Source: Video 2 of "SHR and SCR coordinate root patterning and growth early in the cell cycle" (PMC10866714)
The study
The authors use long-term 3D time-lapse microscopy of living Arabidopsis roots to follow SHORTROOT (SHR), a mobile transcription factor required for formative divisions (daughters with different fates), as opposed to proliferative ones (daughters with similar fates). shr mutants lack the formative division that makes endodermis and cortex, and have a single ground tissue layer next to the central tissues.

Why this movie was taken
It is part of the basic description of an inducible SHR line, SHR:GAL4-GR UAS:SHR-GFP 35S:H2B-RFP in the shr2 mutant, in which dexamethasone switches on SHR-GFP transcription under control of the SHR promoter. This root was given 10 μM dexamethasone. Green, SHR-GFP; magenta, H2B-RFP, marking nuclei. Single panel: median longitudinal confocal slices of one growing root, not labelled as registered. Frames are 15 min apart; the printed clock (h:min:s) runs from 00:14:29 to 17:59:29. A scale bar is drawn, but its length is not stated.

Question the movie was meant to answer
After induction, when and where does SHR-GFP signal appear, how does it change, and what do cells do over the same period?

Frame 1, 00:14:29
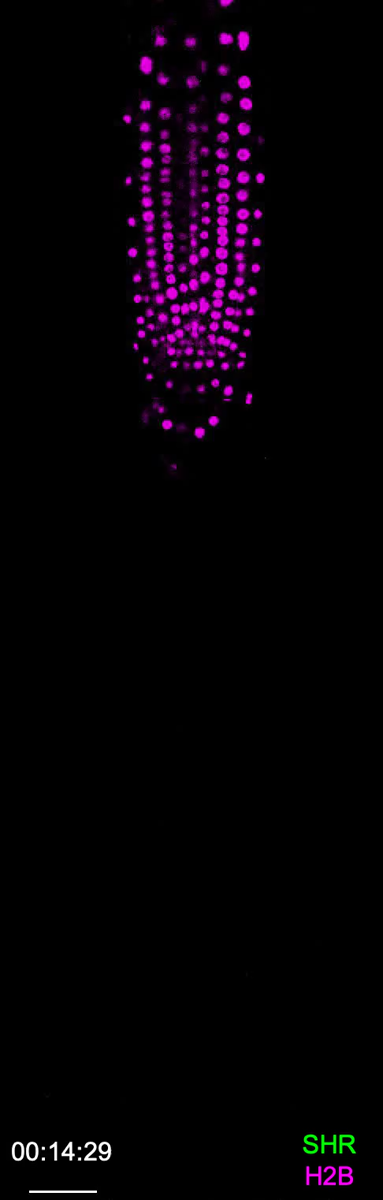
The growing tip of a *shr2* mutant root is still in its uninduced state: H2B-RFP marks nuclei in most tissues, but no SHR-GFP is detectable. Files of dividing cells run back from the stem cell niche, where they converge, with the root cap covering the tip. Nuclei are packed closely in the meristem and lie farther apart shootward, as cells lengthen. Inside the scattered lateral root cap nuclei, each flank shows an outer file, probably epidermis, then one closely spaced file, probably the mutant's single ground tissue layer, around the fainter stele.

In wild-type roots, SHR is made in the stele and moves through plasmodesmata into the adjacent layer. There it works with SCARECROW in the nucleus to activate targets including the cell-cycle gene *CYCD6;1*, and the cell divides parallel to the root axis, giving endodermis inside and cortex outside. Without SHR, ground tissue cells still divide proliferatively, lengthening their file without adding a layer.

Dexamethasone should release GAL4-GR into stele nuclei to drive *UAS:SHR-GFP*. The missing signal fits the time needed for transcription, translation and GFP maturation, though one frame cannot exclude protein below detection. The test is whether SHR appears in the stele, reaches the ground tissue, and is followed by a second layer.

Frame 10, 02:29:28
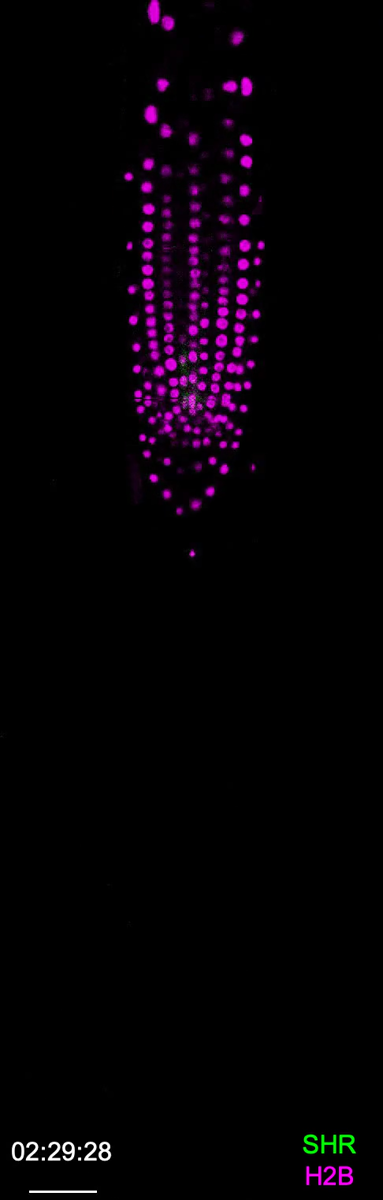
SHR has begun to accumulate: SHR-GFP is first detectable at about 01:59, though very faint, and strengthens at 02:14 and 02:29. It lies at the young end of the stele, just shootward of the stem cell niche and extending toward it, both between nuclei and overlapping several H2B-RFP nuclei. This suggests new protein in cytoplasm and nucleus, the delay of nearly two hours reflecting transcription, translation and GFP maturation after GAL4-GR activation. A small change of optical plane at 01:59 could shift the apparent onset slightly. Older stele cells still show none; the youngest may drive the *SHR* promoter more strongly or receive dexamethasone sooner, but the movie cannot separate these.

No SHR-GFP is evident in the flanking ground tissue files, so movement outward is not yet detectable, though small amounts could be missed. These files show no second layer.

Meanwhile the root keeps growing. The meristem and older nuclei behind it all advance tipward, the tip somewhat farther, probably because expanding cells farther shootward push it forward and meristem cells also enlarge.

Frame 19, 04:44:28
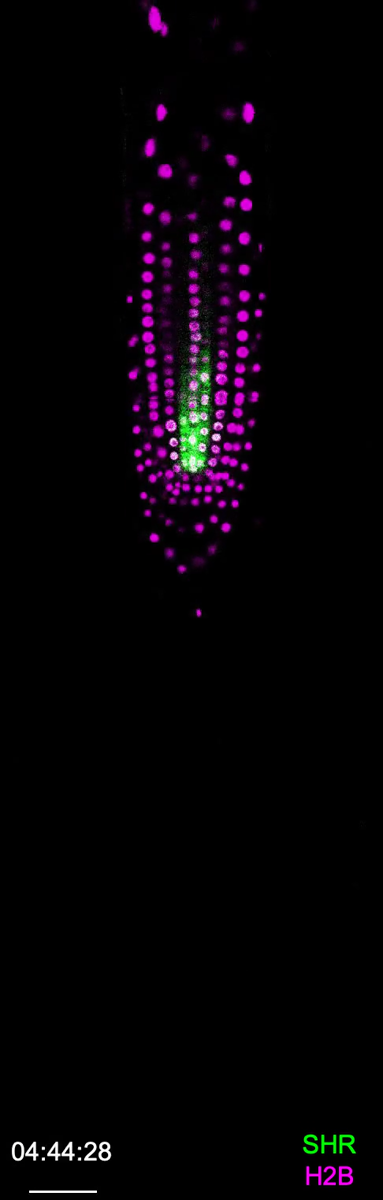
SHR is now leaving the stele that makes it and collecting in the neighbouring ground tissue. In the stele, SHR-GFP rises steeply and fills both cytoplasm and nuclei, strongest beside the stem cell niche and fading shootward as older stele cells join in. From roughly 03:15 to 03:45, about an hour or more after its first appearance, it also tints the nearest ground tissue nuclei. By 04:44 the youngest of these on both flanks are clearly SHR-positive, with little cytoplasmic signal.

Because the *SHR* promoter is stele-specific in other work, this delayed, one-layer spread fits protein passing through plasmodesmata. The switch to nuclear signal is probably retention by SCARECROW, which SHR induces and which may also limit further movement: no signal is evident in the epidermis.

The ground tissue is still a single layer on each flank, so SHR arrives before any visible formative division. Meanwhile the tip advances about twice as far as older nuclei, showing that cells between them keep lengthening.

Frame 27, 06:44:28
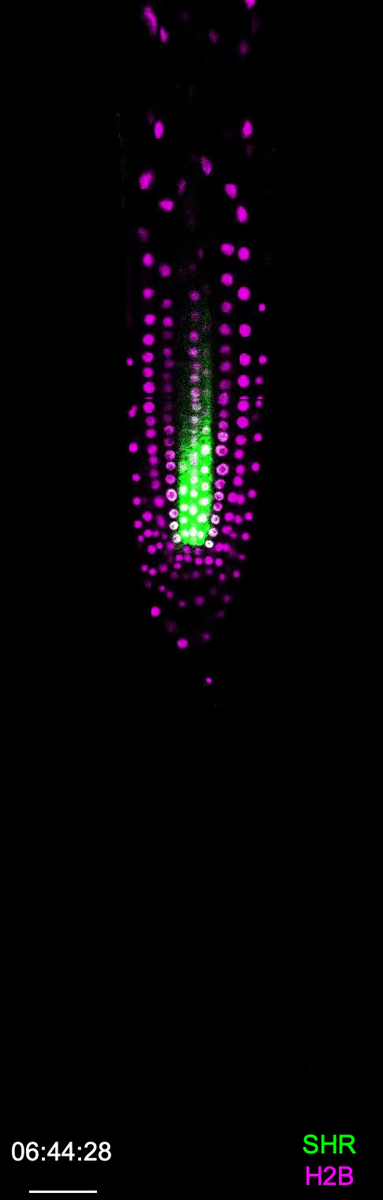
The stele keeps building up SHR and remains a far richer pool than the ground tissue it supplies. Apart from an abrupt dimming at 05:29, when the optical plane changes, SHR-GFP rises steadily, roughly doubling in the imaged plane between 05:29 and 06:44. By then young stele cells are filled across cytoplasm and nuclei, near the display's limit. The strong domain has lengthened shootward and still grades into weaker older cells, as expected if they accumulate protein later or express less.

In the ground tissue, SHR stays nuclear and now marks a longer run of cells on each flank, including those at the stele's tipward corners, near the stem cell niche. Confinement to one layer persists despite the larger source, which supports nuclear trapping, probably with SCARECROW. Nuclei just tipward of the stele show no clear signal.

No second ground tissue layer is visible nearly five hours after SHR appeared, so cells may still need to build up targets such as *CYCD6;1* or reach a responsive cell-cycle stage. The tip meanwhile advances roughly four times as far as the older nuclei, so elongation between them continues strongly.

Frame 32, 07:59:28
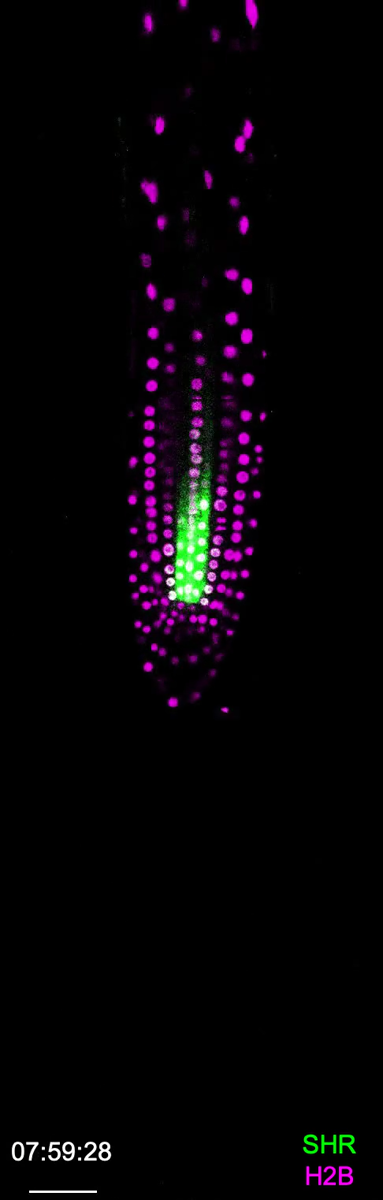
A ground tissue cell that contained SHR has entered mitosis, but it divides proliferatively. In one flank's file, about seven cells shootward of the stem cell niche, an enlarged nucleus is clearly SHR-positive at 06:59, loses more than half its SHR-GFP by 07:14, and is almost empty at 07:29 while still round. It condenses into a plate lying across the root axis at 07:44, and by 07:59 its chromatin has separated into two bars stacked along the axis, so the daughters should lengthen the file rather than add a layer. Because SHR starts falling before the chromatin condenses, turnover or reduced import late in the cell cycle is likelier than simple dispersal when the nuclear envelope breaks down. SHR presence alone therefore did not reorient this division. The cell may have received too little SHR, or received it too late in its cycle, to change its division plane.

Elsewhere SHR stays high in young stele cells and nuclear in one flanking layer, strongest near the niche. The abrupt narrowing and shootward dimming of the domain at 07:29 come with a change of optical plane, so they do not show protein loss. The tip advances while the oldest nuclei scarcely move, so the cells between still elongate.

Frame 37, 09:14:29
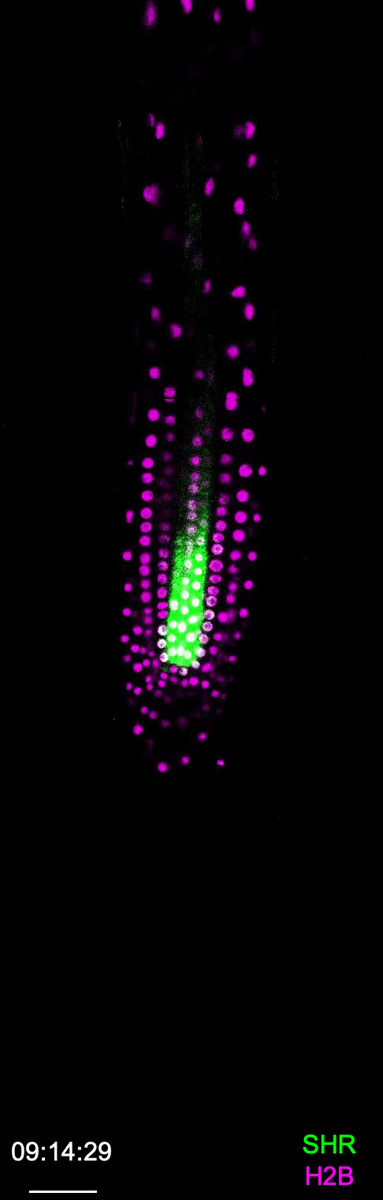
A second SHR-containing ground tissue cell now divides proliferatively, on the opposite flank from the first. A few cells shootward of the niche, its enlarged nucleus loses SHR-GFP progressively from 08:14 and has almost none by 08:44, although it is still round and its neighbours remain strongly positive. At 08:59 its chromatin forms two bars stacked along the root axis, and by 09:14 two small SHR-poor nuclei follow. As in the first division, SHR leaves the nucleus before the chromatin separates, so this looks like a regular late-cycle loss by turnover or reduced import, not just dispersal at envelope breakdown. The first dividing cell's daughters are regaining SHR by 09:14, about an hour after they separated. All these daughters stay in the original file, so about seven hours after SHR first appeared no second layer is visible.

SHR also reaches the cells capping the stele: from about 08:29 to 08:44 a nucleus at the quiescent centre's expected position becomes positive and stays so. In wild-type roots SHR is likewise retained in quiescent centre nuclei [PMC4946880], so movement is probably tipward as well as lateral.

Stele SHR stays high near the niche, and faint signal appears in much older stele without a change of plane, suggesting later accumulation there.

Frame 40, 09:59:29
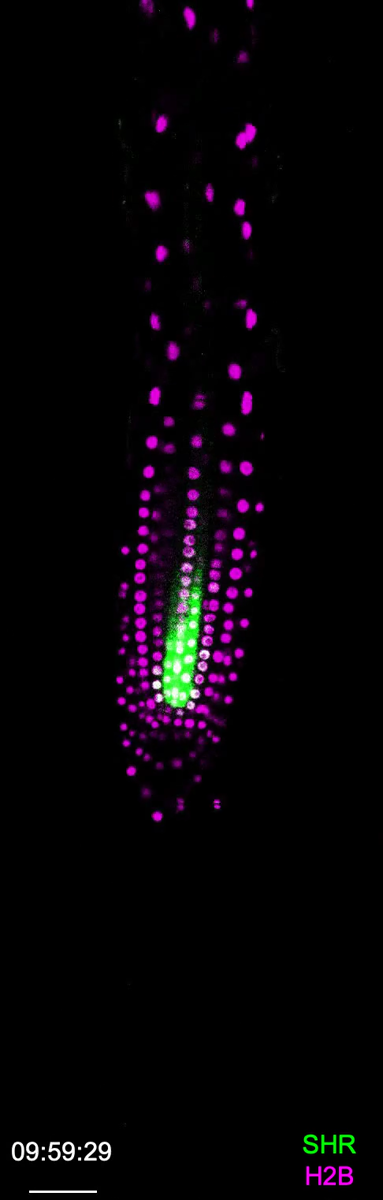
One ground tissue cell now appears to divide formatively, the first visible case, nearly eight hours after SHR appeared. Roughly nine cells shootward of the niche, on the flank of the first proliferative division, an enlarged nucleus loses more than half its moderate SHR-GFP between 08:44 and 09:14, then is compact and nearly SHR-free at 09:29. By 09:44 two small nuclei lie side by side across the radius, and they persist at 09:59. Their arrangement implies a new wall parallel to the root axis, though no wall is labelled; the inner and outer daughters are probably prospective endodermis and cortex.

SHR thus falls before this formative division as it did before the proliferative ones, so the loss itself does not set the plane. The cell also never held as much SHR as cells nearer the niche that have not divided this way. Peak SHR therefore seems unnecessary; SHR's timing within the cell cycle may matter more.

The abrupt narrowing of the SHR domain at 09:29, with nuclei dimming in the opposite ground tissue, reflects a change of optical plane. The quiescent centre nucleus dims at the same moment but remains detectably SHR-positive.

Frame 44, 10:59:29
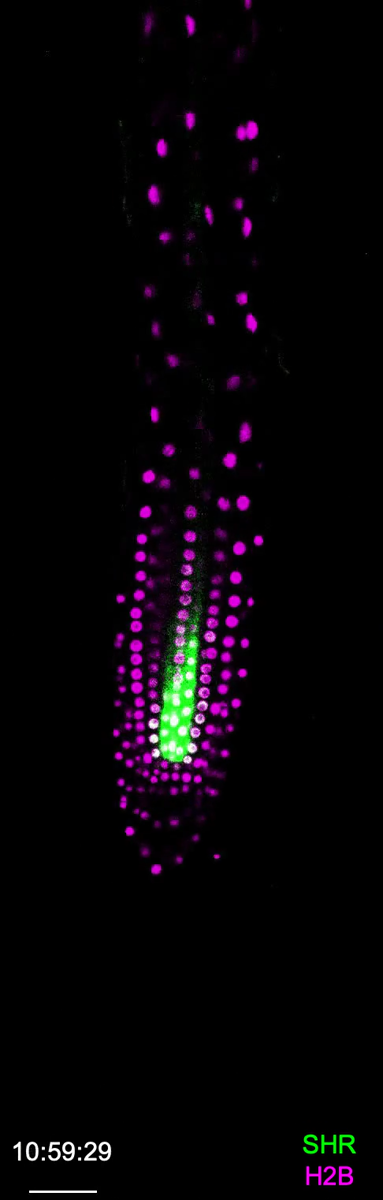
The one formatively dividing ground tissue cell now holds its two-layered arrangement: its paired nuclei stay side by side across the radius from 09:44 to 10:59 and travel tipward together, so they are probably real daughters rather than a passing overlap. The outer nucleus appears larger, perhaps because the inner one lies partly outside the plane. By 10:59 the inner daughter, the presumptive endodermis, shows a trace of SHR-GFP and the outer almost none, a first hint of unequal SHR.

SHR returns more strongly after the second proliferative division. One of that cell's daughters, nearly empty at 09:59, becomes clearly SHR-positive by 10:59, while the first proliferative division's daughters remain positive. Loss around mitosis is therefore temporary, and these cells begin their next cycle already holding SHR.

No other ground tissue cell visibly divides this hour. The formative pair's shootward neighbour has an enlarged, SHR-positive nucleus, as might be expected late in the cell cycle, but nearer the niche cells with more SHR remain undivided. SHR alone therefore does not set off division at once; cells probably respond when their cycle allows.

The strong stele domain spans about the same cells, suggesting supply near a plateau, although display saturation could hide a rise. The tip keeps advancing past nearly stationary older cells.

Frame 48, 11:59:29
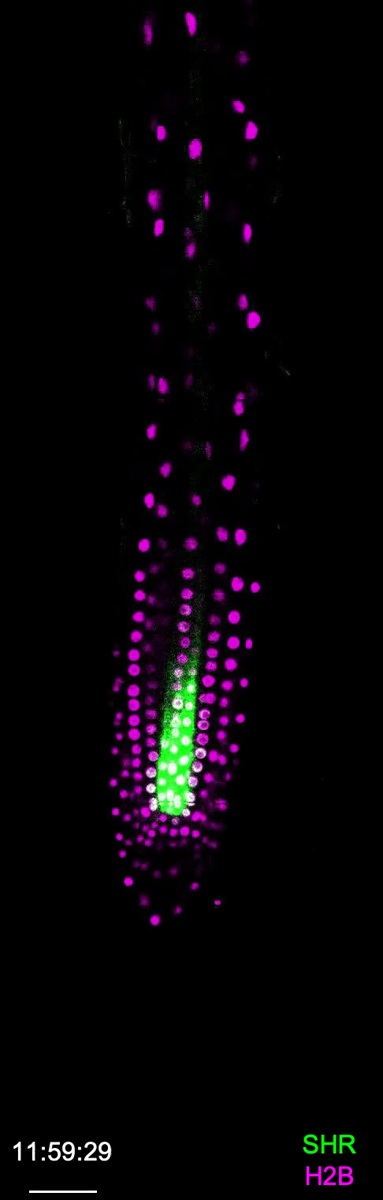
The ground tissue spends this hour preparing for division: no cell clearly enters mitosis, and the two-layered stretch remains one cell long, but SHR is draining from nuclei that are still round. The formative pair's enlarged shootward neighbour falls steadily from strongly SHR-positive at 10:59 to almost empty at 11:59, with its H2B-RFP unchanged and most neighbours keeping their SHR. A cell tipward of the pair, beyond the first proliferative division's daughters, begins a similar fall from 11:44. Earlier divisions were preceded by the same loss, so both cells are probably late in their cycle; cell-specific turnover or reduced import fits better than a focal shift.

The formative daughters stay side by side across the radius, over two hours after they appeared, which strengthens the case for a real change of division plane. The inner one now holds modest SHR while the outer has almost none, as expected if the daughter touching the stele is resupplied and retains the protein.

Nuclei near the niche keep their SHR without dividing; those that look split at 11:59 lie on an imaging seam, so they are not evidence of mitosis.

In the stele, one nucleus toward the shootward end of the strong domain brightens steadily from 11:29. Elongation continues to carry the whole domain tipward with the meristem.

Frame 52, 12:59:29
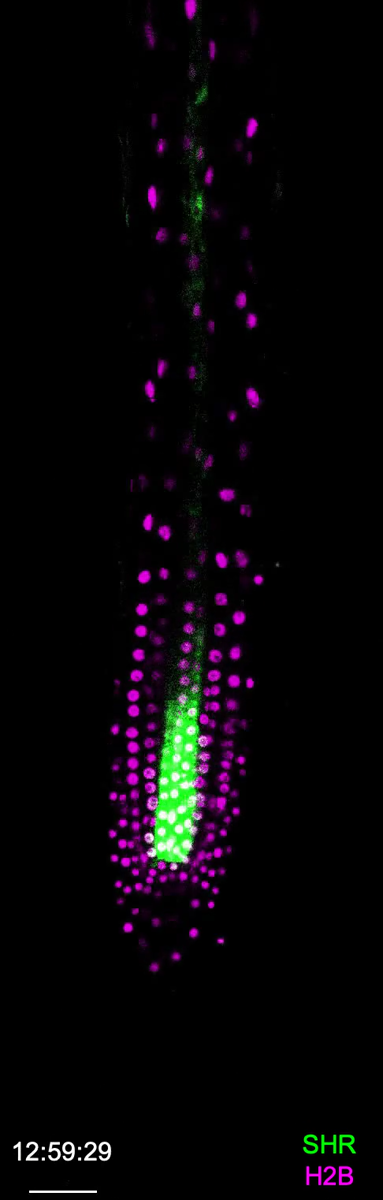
The ground tissue now enters a burst of formative divisions: about five cells divide parallel to the root axis within an hour, and the opposite flank divides this way for the first time. On the first pair's flank, its SHR-emptied shootward neighbour and the cell just tipward of the first proliferative division's daughters both have compact chromatin at 12:14 and paired nuclei across the radius by 12:29. The next two cells shootward follow, one pair appearing at 12:44 and the other at 12:59. On the opposite flank, a cell near the niche loses its SHR-GFP from 12:14 to 12:44 while adjacent nuclei keep theirs, and at 12:59 two small nuclei lie side by side at its level.

The two farthest cells shootward had held only low SHR, so a small amount may suffice to change the plane. Cells with more SHR, including the proliferative daughters, still wait, suggesting that cell-cycle stage sets when a primed cell divides.

The optical plane shifts at 12:59, so the sudden widening of stele SHR, stronger signal in older stele and dimmer flanking nuclei do not show a surge. The original pair is still recognisable there, its inner nucleus clearly SHR-positive and its outer one almost SHR-free. The tip continues to advance.

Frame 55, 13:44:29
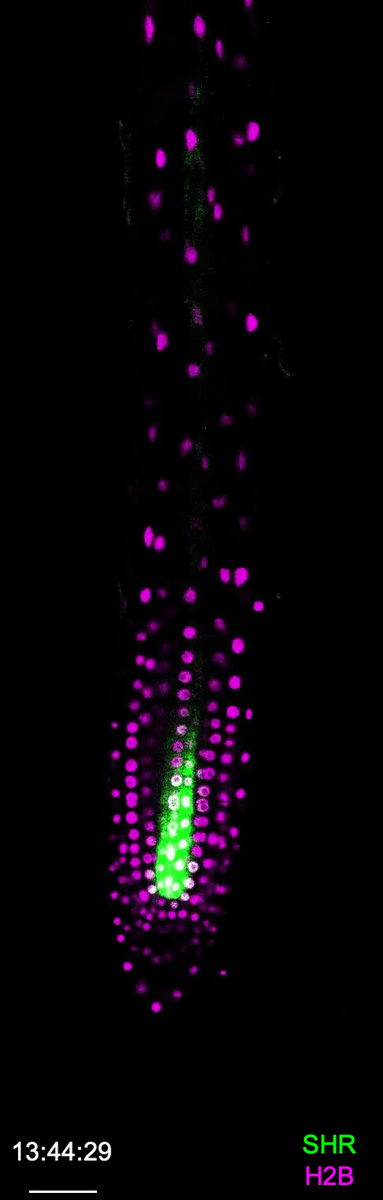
The second ground tissue layer now extends toward the niche on one flank and shootward on the other, one cell at a time. On the first flank, the cell tipward of the 12:29 pair has compact chromatin at 13:29 and two nuclei side by side across the radius at 13:44, a formative division. The next cell tipward has lost most SHR-GFP by 13:29 and its chromatin is compact at 13:44, so it is probably about to divide. On the opposite flank, a second level, several cells shootward of the first pair, shows an outer nucleus with a faint inner partner at 13:14.

Between the paired levels, the two daughters of the first proliferative division remain single, round and SHR-positive, as expected if each cell responds when its own cycle permits rather than the layer switching together. Newly paired nuclei carry little SHR-GFP, consistent with the loss before mitosis, whereas single nuclei beside the niche remain strongly positive. Abundant SHR alone therefore does not predict which cell divides next.

The optical plane shifts between 13:14 and 13:29, so the narrower stele signal, weaker opposite flank and dimmer inner partners do not show SHR loss. The tip continues to advance.

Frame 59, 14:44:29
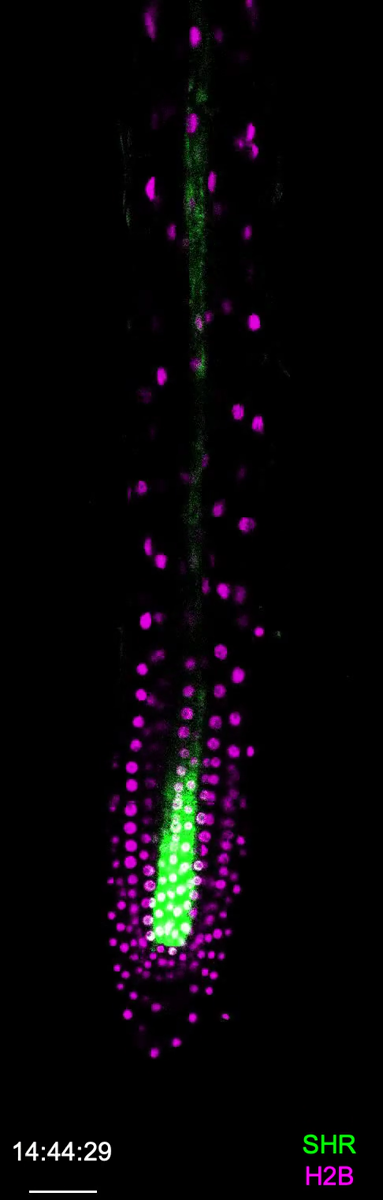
Formative divisions continue on both flanks, and the two layers now clearly differ in SHR. On the first flank, the cell whose chromatin was compact at 13:44 shows paired nuclei across the radius at 13:59. On the opposite flank, a cell just tipward of the 13:14 pair narrows at 13:59 and from 14:14 has an outer nucleus with a faint inner partner, giving three two-layered levels there.

In the earliest pair, and in the opposite flank's pair nearest the niche, the inner nucleus carries strong SHR-GFP while its outer partner shows almost none. This matches wild-type roots, where SHR is retained in endodermal nuclei [PMC4946880]. The inner daughter probably still receives SHR from the stele and traps it with SCARECROW. Nearer the niche on the first flank, the SHR-positive nuclei touching the stele are inner daughters of recent pairs; their outer partners lie partly out of the plane.

The two daughters of the first proliferative division are losing SHR, and the tipward one has compact chromatin flattened along the axis at 14:44, probably metaphase.

A nucleus at the quiescent centre's position stays SHR-positive through a focal shift at 14:14, strengthening the case for tipward movement. That shift also explains the abruptly wider stele domain and brighter older stele.

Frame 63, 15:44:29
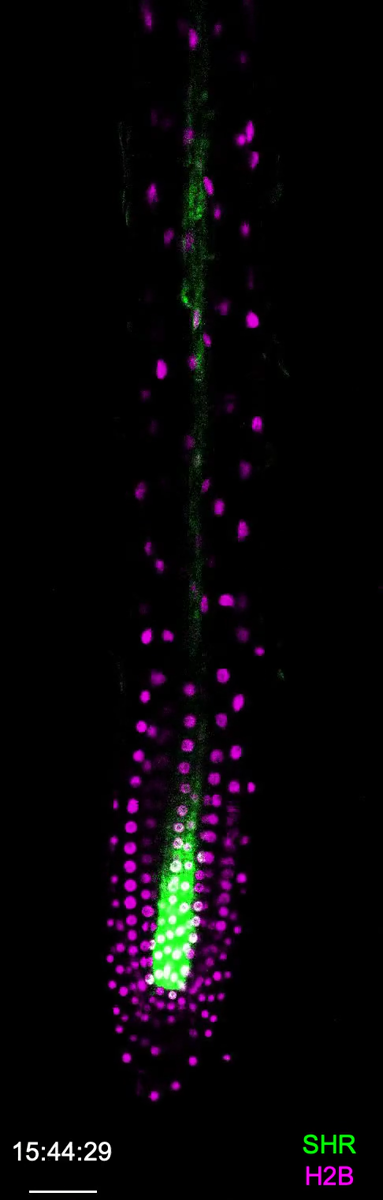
Cells that first divided proliferatively now divide formatively. On one flank the two daughters of the first proliferative division, which had regained SHR and then lost it again, both split across the radius: the tipward one, compact at 14:44, is paired at 14:59, and its sister, compact at 14:59, is paired at 15:14. That is about seven hours after their mother divided. The same lineage has therefore changed its division plane after a cycle spent with SHR present from near its start, which fits a need for early exposure, though a rising dose would also fit.

On the opposite flank, a cell near the niche loses its SHR-GFP abruptly, has compact chromatin at 15:29 and shows two nuclei side by side at 15:44. Two levels shootward, one daughter of the second proliferative division fades gradually in SHR and is also replaced by a side-by-side pair at 15:44. Between them, the earlier pair keeps SHR in its inner nucleus and almost none in its outer.

SHR-rich cells near the niche therefore do divide formatively, just later than some cells with less SHR. The shootward stele domain dims slightly, perhaps from dilution, turnover or focal drift.

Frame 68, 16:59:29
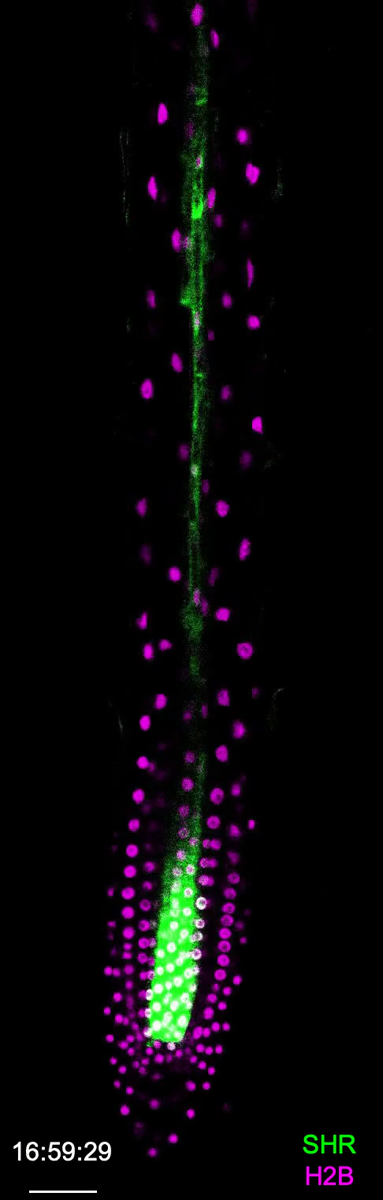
The last undivided daughter of the two proliferative divisions now divides formatively. On the opposite flank its SHR-GFP is gone and its chromatin is a compact plate lying along the root axis at 15:59, and by 16:14 an outer and a fainter inner nucleus lie across the radius. All four daughters of the early proliferative divisions have thus turned to formative division, each roughly seven hours after its mother's mitosis. The side-by-side pairs that appeared on this flank at 15:44 persist, so at least six consecutive levels here are two cells thick.

The layers sustain different SHR levels. From 16:44, when the optical plane changes, the opposite flank shows SHR-positive inner nuclei beside outer nuclei with almost none, strongest nearest the niche. On the first flank the inner nuclei keep SHR in clear rings around a darker centre, probably the nucleolus. Protein from the stele is thus still being retained in the layer touching it, as expected of endodermis.

The plane change also explains the abruptly wider stele domain and brighter older stele. One nucleus at the quiescent centre's position stays SHR-positive, even across the shift; nuclei farther tipward remain negative. The tip keeps advancing while older cells barely move, so elongation continues.

